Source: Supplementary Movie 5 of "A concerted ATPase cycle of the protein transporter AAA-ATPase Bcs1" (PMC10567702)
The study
Bcs1 is a ring of seven identical subunits in the inner mitochondrial membrane that uses ATP to move a folded protein, the Rieske iron-sulfur protein, across it. The authors put purified mouse Bcs1 (made in Pichia yeast) into soy lipid membranes and image single complexes in buffer at ambient temperature by high-speed atomic force microscopy (HS-AFM), under different nucleotide conditions.

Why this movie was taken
Earlier structures were static snapshots, so the authors imaged the matrix-facing side, with its large ATPase domains, while ATP was present (0.25 to 200 µM across the study; the value for this movie is not stated). There is no fluorescent marker: the colour scale shows surface height, brighter being higher. Single panel, one membrane patch on mica seen from above, 100 nm wide, 300 × 300 pixels, 1 frame per second; printed clock 1 to 362 s. Scale bar 20 nm.

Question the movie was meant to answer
Does the matrix-facing surface of individual Bcs1 complexes change over time in the presence of ATP, and if so, how?

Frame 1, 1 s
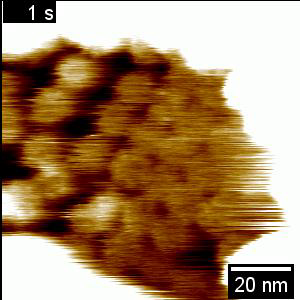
Bcs1 is a ring of seven AAA-ATPase subunits, anchored by transmembrane helices in the inner mitochondrial membrane, with its large ATPase domains facing the matrix. In mitochondria it carries the already folded Rieske protein across the membrane, a late step in assembling respiratory complex III. Earlier structures show that nucleotide changes the shape of the ring and its internal cavities, which suggests an airlock-like mechanism, but static snapshots cannot show how the seven subunits move in time. Here purified rings sit in a lipid membrane with ATP, and no Rieske substrate is mentioned, so any motion would probably reflect the ATPase cycle itself.

At the start, the rings are crowded together, each presenting a rounded ATPase face roughly 11–13 nm across. They stand apart on one side of the patch, with deep gaps between them, and pack so tightly on the other that their outlines merge. Their heights already differ: one well-separated complex stands clearly above its neighbour, and another tall one lies further along the patch. These could be different nucleotide-dependent conformations, but tilt, uneven support or attached material would look similar. Neither subunits nor a central pore are resolved, so the test is whether individual complexes change height or shape while their neighbours do not.

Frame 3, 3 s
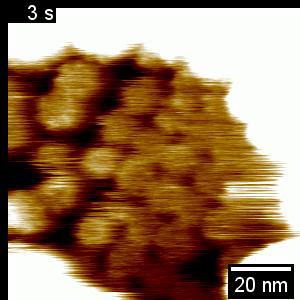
Individual Bcs1 rings are changing height within about a second, and out of step with their neighbours. The well-separated complex that stood tallest has dropped and broadened by 2 s and stays low at 3 s. Its adjoining neighbour did the reverse, rising into a compact, tall form at 2 s; by 3 s only its far side is high, perhaps because it switched while the tip was crossing it. A third ring, at the edge of the gap, rose and stayed up for both seconds, and one deep in the cluster is tall at 2 s only. One near the patch's lower border went from partly high to low and broad, then compact and higher again.

Because adjacent rings move in opposite directions, drift or a membrane-wide shift cannot explain this. In the same study's companion movies, complexes without nucleotide look like hollow rings and those with the ATP analogue ATPγS like flat disks. Cryo-EM finds the matrix cavity wide open without nucleotide or with ADP, and collapsed with ATP analogues (PMC11143374). The low form here is therefore probably the ATP-bound, contracted state and the tall form the open, ADP or empty state; rocking or tip contact remain possible for single events.

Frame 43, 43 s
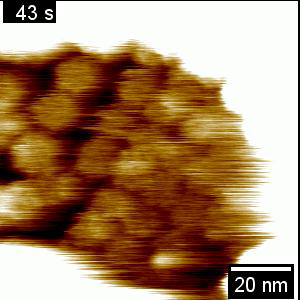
The Bcs1 rings keep switching one at a time, and the tall form is a brief excursion from the low, broad form. The upper ring of the well-separated pair stands up at 4, 16 and 24 s, low again a second later each time, and by 43 s both members of the pair are low, broad and clearly separate. The ring at the edge of the gap, tall at 3 s, is low by about 5 s.

Tightly packed rings switch too. A ring on the cluster's gap side is tall at 11, 24 and 26 s, each time for a single second. The site deep in the cluster that was tall at 2 s is tall again at 16 s, and a ring near the far margin stands up at 36 s, with no visible wave through neighbours. That suggests each ring turns over ATP independently: mostly holding the flat form, probably ATP-bound, and briefly opening as one unit before ATP closes it again. The short, bright feature near the lower margin at 43 s could be an opening ring or loose material. A loosely packed ring near the deep gap also shifts sideways, so rocking remains possible there.

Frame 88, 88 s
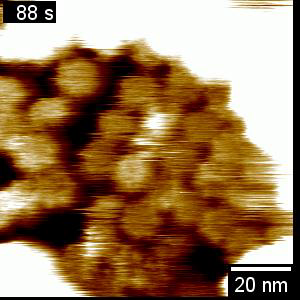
Individual Bcs1 rings go through the height change repeatedly, which fits a turning-over cycle better than a one-off collapse. A ring inside the cluster stands up at 50 s as a hollow ring about 10–11 nm across with a central dip, and is tall again at 70–71 s. The gap-side cluster ring is fully raised at 75 s, low in between, and raised again at 88 s among lower, broader neighbours. The upper ring of the separated pair peaks at about 64–67 s, then settles to about 13 nm wide at intermediate height. Its partner is tall and narrow at 58 and 65 s, broader at 73 s, and again short and high at 88 s, perhaps caught mid-switch.

The hollow centre identifies the tall form as the open ring, probably with ADP or no nucleotide; the flat form between visits is probably ATP-bound. Each visit would then be one round of product release and ATP rebinding. The streaky high spot near the cluster's lower edge recurs throughout, and another inside the cluster grows exceptionally tall by 88 s; unstable rings or loosely attached protein are both possible. The bright feature at the lower margin was gone by 51 s.

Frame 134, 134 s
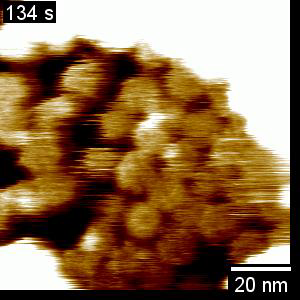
The Bcs1 rings keep opening and flattening individually, and the same sites return. The gap-side ring raised at 88 s is already a broad, low disk by 90 s, but it opens again for a single second at 115 and at 128 s. The ring inside the cluster that opened at 50 s does so again at 104–106 s, at 109 s, and at 134 s, when it is a compact ring about 10–11 nm across. The upper ring of the separated pair is tall at 105 s and flat at 106 s. Across the gap, a tall ring on the loosely packed side is only half raised at 111 s and low from 119 s onward. These staggered changes support independent, probably ATP-driven cycles.

One-sided height could also mean tilting. The lower member of the separated pair moves toward the cluster, becomes a crescent by 111 s, then turns streaky, so its short shape at 88 s now looks more like rocking than a ring caught mid-switch. The exceptionally tall spot spreads into a ridge across several rings, which favours loosely attached protein over one raised ring.

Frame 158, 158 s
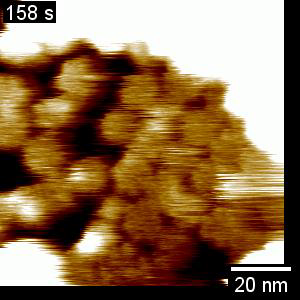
Single Bcs1 rings in the cluster stand up and flatten again within one or two seconds. The repeatedly active ring, raised at 134–135 s, is level with its neighbours at 136 s and opens once more at 144 s for one second, with a clear central hollow. The gap-side ring opens at 148 s only, a ring near the far margin is raised at 137–138 s, and another inside the cluster is a round dome at 154 s only, low at 153 and 155 s. Open visits of about 1–2 s are therefore separated by much longer flat periods. If the flat form holds ATP, hydrolysis or a step just after it is probably slow, and rebinding ATP fast. Each ring rises as a rounded whole, as expected if the seven subunits act together; in AAA rings generally, ATP sits between neighbouring subunits, which could couple them.

The poorly held ring in the gap behaves differently. It stays streaky until 154 s, then by 158 s lies several nanometres away against the loosely packed group, clearly outlined and with one high side. That is movement of the complex, and its uneven height probably reflects tilt. The tall spot inside the cluster flares at 150 s and fades by 158 s, which still suits loose protein.

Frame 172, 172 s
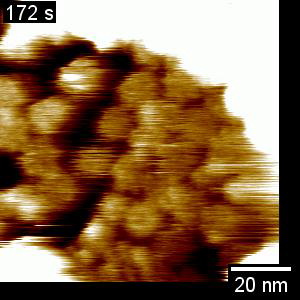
Two different kinds of height change are now visible among the Bcs1 rings. Inside the cluster, the repeatedly active ring is partly raised at 169 s, flat at 170 and 171 s, and by 172 s stands up as a rounded, even ring about 10–11 nm across with a shallow central dip, while its neighbours stay low. That fits the whole ring opening in about 1 s, probably as nucleotide is hydrolysed or released.

The upper ring of the separated pair is less simple. It subsides until 165 s, then is high on its cluster-facing side at 167 s, across much of its face at 170 s, and on the opposite side at 172 s, while its outline stays broad, about 13–14 nm. A tilting complex or mobile attached protein explains this better than all seven subunits moving evenly, although uneven subunit motion remains possible. Its earlier height changes therefore may not all be ATPase cycles.

The ring below it goes from one-sided to rounded and even, probably by levelling.

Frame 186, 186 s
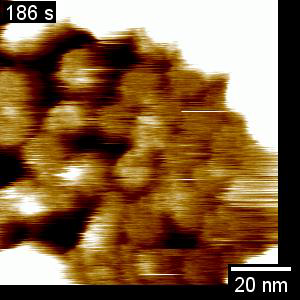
Bcs1 rings are both switching height and moving laterally. The ring that opened inside the cluster at 172 s is still round, even and hollow at 174 s but flat and level with its neighbours at 175 s. This open visit lasted about 3 s, which fits a brief empty or ADP-bound state ended when ATP binds and the ring contracts into its flat form.

The lower ring of the separated pair changes outline repeatedly, crosses about 5 nm of the gap and touches the cluster-edge ring by 184 s. A vacancy inside the cluster shifts roughly one ring's width between 184 and 186 s, probably because a ring slid into it. Complexes can therefore diffuse where packing leaves room.

The upper ring's high spot keeps changing sides, with a nearly even face at 181 s, still favouring tilt or mobile attached protein. The gap-side cluster ring, broad and low at 184 s, is high over its lower half at 186 s; mid-scan switching or tilt would both give that.

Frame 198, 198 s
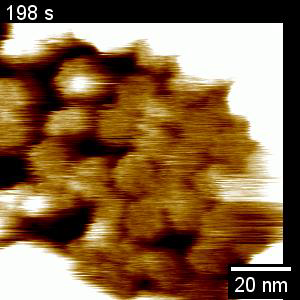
The gap-side Bcs1 ring goes through another brief, whole-ring rise. High over only its lower half at 186 s, it is broad and low by 187–188 s, then stands up as an even, round dome with a hollow centre at 194 s and is flat again by 195 s. It was also flat at 193 s, so the open state lasted about 1 s. Its return to an even ring makes mid-scan switching the likelier reading of 186 s, though tilt is not excluded, and the repeat fits successive, probably ATP-driven cycles of opening and closing. A feature near the cluster's lower margin is high at 192 and 194 s and down by 196 s, but it sits in a less stable area.

The vacancy moves about one ring's width by 190 s and is back by 192 s, so neighbouring rings probably hop reversibly in the membrane.

The upper ring of the separated pair keeps its broad outline while a small peak wanders over it, ending near its centre, still favouring mobile attached protein or rocking. The lower ring has not stayed docked to the cluster.

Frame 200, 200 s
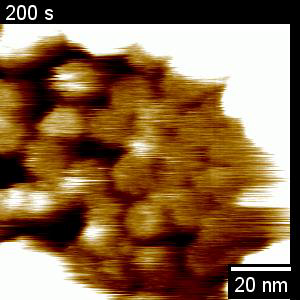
The repeatedly active Bcs1 ring inside the cluster switches to its tall form in about one frame. It is a flat disk level with its neighbours at 198 s, stands out as an even ring with a visible central hollow, about 11 nm across, at 199 s, and is still raised at 200 s. The tightly packed ring next to it stays broad and low throughout, which again argues for independent switching rather than a wave through contacts. A rise of about 1 s or less, with the whole outline coming up together, fits the seven subunits opening in concert, probably after ATP is hydrolysed or its products leave; sequential steps faster than the scan would look the same.

The separated pair behaves differently. The upper ring's central peak breaks into streaks toward one side by 200 s, while the lower one goes from oblong to rounded to flat-sided, both favouring rocking or mobile attached protein. A small peak that appears at the gap edge by 200 s is much narrower than a ring, so it is probably loose material too.

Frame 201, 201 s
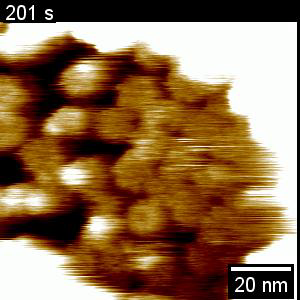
The open Bcs1 ring inside the cluster holds its new shape: it stood up at 199 s and at 201 s is still a raised ring with a hollow centre, its packed neighbours broad and low. The open state has therefore lasted at least about 2 s after a rise of about 1 s or less, so this is a held conformation and not a momentary flicker. A plausible reason is that the ring, with ADP or no nucleotide, waits until ATP has loaded before all seven subunits close, but nucleotide occupancy is not visible here.

The small peak at the gap edge has mostly gone, while brief spikes only a few scan lines high appear over rings deeper in the cluster. Both are much too narrow for a whole-ring change and fit loose, mobile material, possibly the same piece. The separated pair remains unsteady: the upper ring is now high over most of its face, and the lower one is oblong with one high end, which still favours rocking or attached protein.

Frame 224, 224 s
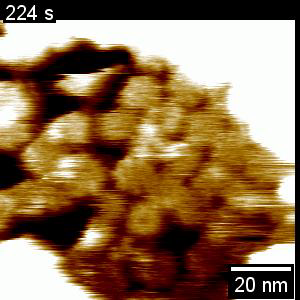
The same Bcs1 ring inside the cluster closes and opens again. Raised from 199 to 202 s, it is flat by 203 s, stays flat through 219 s, and is a hollow ring again from 220 to 224 s. The first open state therefore lasted about 4 s and the second at least 4–5 s, with about 17 s flat between them. A return to the same hollow shape in the same place fits repeated ATP binding, which flattens the ring, and hydrolysis, which lets it reopen, better than loose protein, although nucleotide turnover is not measured directly. The gap-side ring also opens, at 211 s, for one second.

The separated pair shows physical instability instead. The upper ring's high spot moves to its opposite side and grows; by 224 s its outline is cut straight along a scan line, probably because the complex shifted or rocked mid-scan. The lower ring leans onto the loosely packed ring beside it by 216 s and stays in contact at 220 and 224 s.

The narrow gap beside the switching ring opens to about one ring's width by 205 s and persists, so neighbours probably rearranged. That extra room has not stopped it cycling.

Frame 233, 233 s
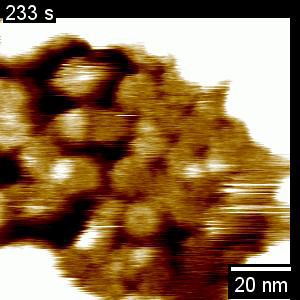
The same cluster ring flattens and opens again, making this the third time since 199 s that it has reached its tall form. The raised ring at 224 s is a broad, flat disk by 225 s, so closing, probably on ATP binding, takes about a second or less, like the rise at 199 s. The ring stays flat through 231 s, then is raised at 232 and 233 s, about 11 nm across with a clear central hollow. Repeated two-state switching at one site favours ATP cycling with all seven subunits moving together. The hollow marks the ring's axis and matches an open matrix cavity, absent from the flat form. The vacancy beside the ring has narrowed, yet cycling continues.

The separated pair stays unsteady: the upper ring turns oblong, breaks into streaks at 231 s and is a lower oval by 233 s, while its partner again meets the cluster-edge ring. A very high spot deep in the cluster, present from 227 to 230 s, then fades and splits, probably loose protein.

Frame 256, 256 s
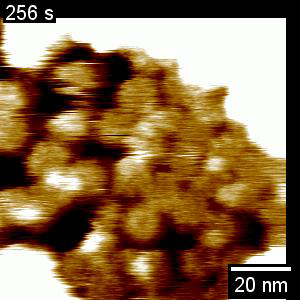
The same cluster ring has opened again, the fourth time since 199 s that it has reached its raised form. The raised ring at 233 s is broad and flat from 234 s, stays flat through 254 s, and is round, raised and about 11 nm across at 255 and 256 s. The central hollow appears again, so the ring evidently returns to one defined open shape, as expected if all seven subunits release and rebind nucleotide together. The flat wait of about 21 s is far longer than the open visits, so the ring probably spends most of its time with ATP bound.

The separated pair behaves less simply. The upper ring is a tall, round dome at 237 s, drops by 245 s, and is a flattened oval at 252 s, then partly streaked at 256 s. Its partner leaves the cluster-edge ring by 245 s and stands taller at 252 s. Conformational switching may contribute, but drift and tilt are mixed in.

Two narrow peaks deep in the cluster hold nearly the same places until 252 s; one is gone by 256 s. This suggests protein stuck to particular rings rather than freely roaming material.

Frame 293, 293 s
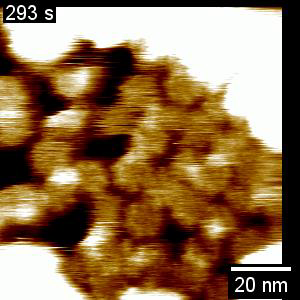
The repeatedly active cluster ring completes another cycle, and a second ring nearby opens briefly. The first stays raised until 258 s, is flat from 259 to 281 s, opens again at 282–285 s with a clear hollow, and is flat from 286 s through 293 s. Its open visits now last about 4 s, against roughly 20 s flat. Another ring deeper in the cluster is low at 274 s, a raised, round dome at 275 s and low again at 276 s. Irregular waits fit chance steps in each ring's ATP cycle rather than a fixed rhythm shared between rings.

The separated pair stays mechanically unsettled. The upper ring is mostly high from 262 s, but its peak keeps moving across its face, alternating with streaky views. Its partner turns wedge-shaped, reaches the cluster-edge ring at 287 s and has left it by 293 s. Tilt, drift or attached protein explain this better than an even change of the whole ring. A peak beside the far-margin vacancy persists from 268 s, probably stuck protein or a ring held high.

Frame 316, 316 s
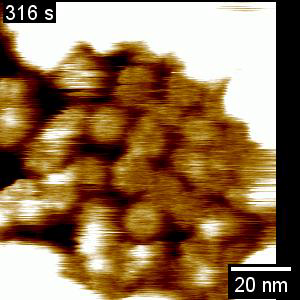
Bcs1 rings at three sites take brief turns in the open form. A ring deep in the cluster, next to the one that rose at 275 s, is a rounded dome at 312 s only, low at 311 and 313 s. The repeatedly active ring, flat since 286 s, stands up again from 314 s and is still even, hollow and about 11 nm across at 316 s. This staggered switching still fits independent, probably ATP-driven cycles, with irregular waits between them.

The cluster-edge ring links mobility and switching. It swings toward the separated pair and touches its lower member at 305 s, draws apart by 308 s, stays low through 314 s, then stands as a compact, even dome at 315 and 316 s. Close packing therefore seems unnecessary for the switch.

The upper ring of the pair still alternates between off-centre peaks and streaks, while its slanted partner leans onto the loosely packed ring below, as expected from tilt or attached protein. High spots also grow near the cluster's lower margin, cause unclear.

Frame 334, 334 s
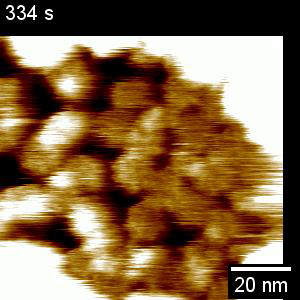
Two Bcs1 rings leave the open state within about a second of each other, and a third opens later, so closing is as local and quick as opening. The cluster-edge ring, an even dome at 316 s, is lower by 317 s, when the repeatedly active ring is still raised; that ring is flat at 318 s after a visit of about 4 s. They are not locked together, and rings between them do not change. The gap-side cluster ring is low at 330 s, a raised, rounded dome at 331 s and mostly low at 332 s. That visit of about 1 s fits another whole-ring opening, ended when ATP probably rebinds and flattens the ring.

The cluster-edge ring later loses its clear outline and is smeared by 331 and 334 s, probably because it moves during the scan.

The upper ring of the separated pair steadies: its streaks settle by 325 s into a compact, off-centre peak about 7 nm wide, on a ring still about 14 nm across. A peak so much narrower than the ring suggests attached protein or a stable tilt. Its partner stays oblong and becomes taller by 334 s, again unlike an even whole-ring change.

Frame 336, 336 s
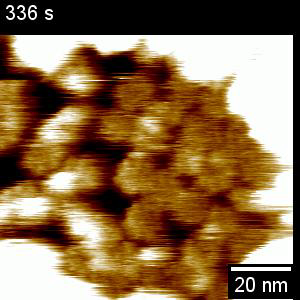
No Bcs1 ring inside the cluster visibly enters the even, open form in these two seconds, so the packed rings are probably holding ATP in the flat form, waiting for hydrolysis or product release. The gap-side ring that opened briefly at 331 s stays flat. The cluster-edge ring is still smeared at 335 s, then regains a clear, low outline about 12 nm across at 336 s. It has probably settled into a steadier position rather than switched.

The separated pair changes differently. The upper ring's compact peak weakens at 335 s, then widens and turns streaky by 336 s, so its steadier spell was short, and mobile attached protein or rocking is likelier than a stable tilt. Its partner remains a tall oval at 335 s, but by 336 s is lower and uneven, with separate high areas; a partial conformational change cannot be excluded, though tilt fits better. A peak about 6 nm wide on a ring beside the cluster-edge ring is also too narrow for a whole-ring change.

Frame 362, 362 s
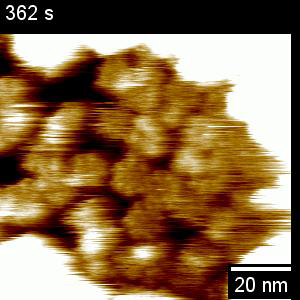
The most mobile Bcs1 complex jumps to the cluster, while a cluster ring keeps cycling in place. The upper ring of the separated pair is still isolated at 342 s. During the 343 s scan its image is cut off along one line, with the open space at the cluster's margin already partly filled, and from 344 s its old site is empty. A broad ring with a similar off-centre peak now sits about 15 nm away, so the hop probably took far less than a second. It stays there through 362 s, but its peak is lower by 356 s and turns streaky. Docking therefore steadies its position without making it level, as expected if attached protein or tilt causes the peak.

The repeatedly active ring, between the gap and a vacancy, is open at 339–341 s, at 350 s, and at 357–358 s, and flat in between and through 362 s. Its unmoved neighbours stay low, again fitting independent cycles of a long flat, probably ATP-bound state and a short open one. Such reversible switching has continued to the end of the recording, although nucleotide state and subunit order remain unseen.

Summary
Bcs1 is a seven-subunit AAA-ATPase ring whose large matrix-side domains are thought to open and close around ATP as it passes the folded Rieske protein through the inner membrane. Here, with ATP and no mentioned substrate, single rings switch between a broad, flat, low form and a tall, narrower ring, about 10–11 nm across, with a hollow centre. The study's companion movies show hollow rings without nucleotide and flat disks with ATPγS, so the low form is probably ATP-bound and contracted, and the tall form open, with ADP or no nucleotide. One cluster ring makes at least sixteen clear open visits of about 1–5 s between 50 and 358 s (for example 199–202, 220–224, 255–258 and 282–285 s). A gap-side ring opens at least eleven times, nearly always for a single second, while packed neighbours stay low. This fits independent ATPase cycles in which all seven subunits probably move together. Loosely held rings also drift, rock or carry uneven peaks, and at 343–344 s the most mobile one jumps to the cluster margin.

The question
Yes, the matrix-facing surface of individual complexes changes with time, reversibly and repeatedly; the movie shows this clearly. The best frames are 198–203 s (a rise within about one frame, held for 4 s, then lost in one frame), 224–225 s (an equally fast fall) and 281–286 s. Neighbours that stay low exclude drift or a membrane-wide shift. How the surface changes is answered partly. The whole outline changes at once, and the centre is hollow only in the tall form, as expected if the open cavity collapses in the low one; cryo-EM during turnover also found all seven subunits uniformly in ATP or ADP form (PMC11143374). Subunits are not resolved here, and steps faster than a scan would be missed. That ATP drives the switching is inferred: rings checked in the no-nucleotide and ATPγS movies keep their form, but occupancy is not seen.

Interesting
First, the two forms share time very unequally. The most active ring is open for about 12% of the recording and the gap-side ring for about 3%, with irregular flat waits of a few to about 30 s. Cryo-EM with ATP and no substrate found about 95% of particles ATP-like (PMC11143374), which agrees. I am fairly sure of the imbalance, and less sure that hydrolysis or a step just after it is the slow one. Dwell times across ATP and ADP concentrations would test this: less ATP should lengthen open visits. At roughly 3–4 cycles per minute, seven ATP per cycle would be about 25 per minute, near the bulk 42 per minute measured for the purified enzyme (PMC11143374), though conditions differ.

Second, some rings carry narrow, off-centre peaks, notably the upper ring of the separated pair, which switched cleanly early on (4, 16, 24 and 105 s), became persistently peaked after about 165 s, and kept a peak at its new site. Attached or unfolded protein, tilt, or uneven subunit motion are possible; my confidence in attached protein is moderate to low. Gentler imaging, further washing and faster line scans over one ring could distinguish them.

Third, rings move sideways: a vacancy shifts at 184–192 s, and a ring jumps about 15 nm at 343–344 s. Lipid-mediated attraction, simple crowding or a push from the tip could explain this; the movement is clear, the attraction is a guess. Tracking at lower density, different lipids and varied tip force would test it.

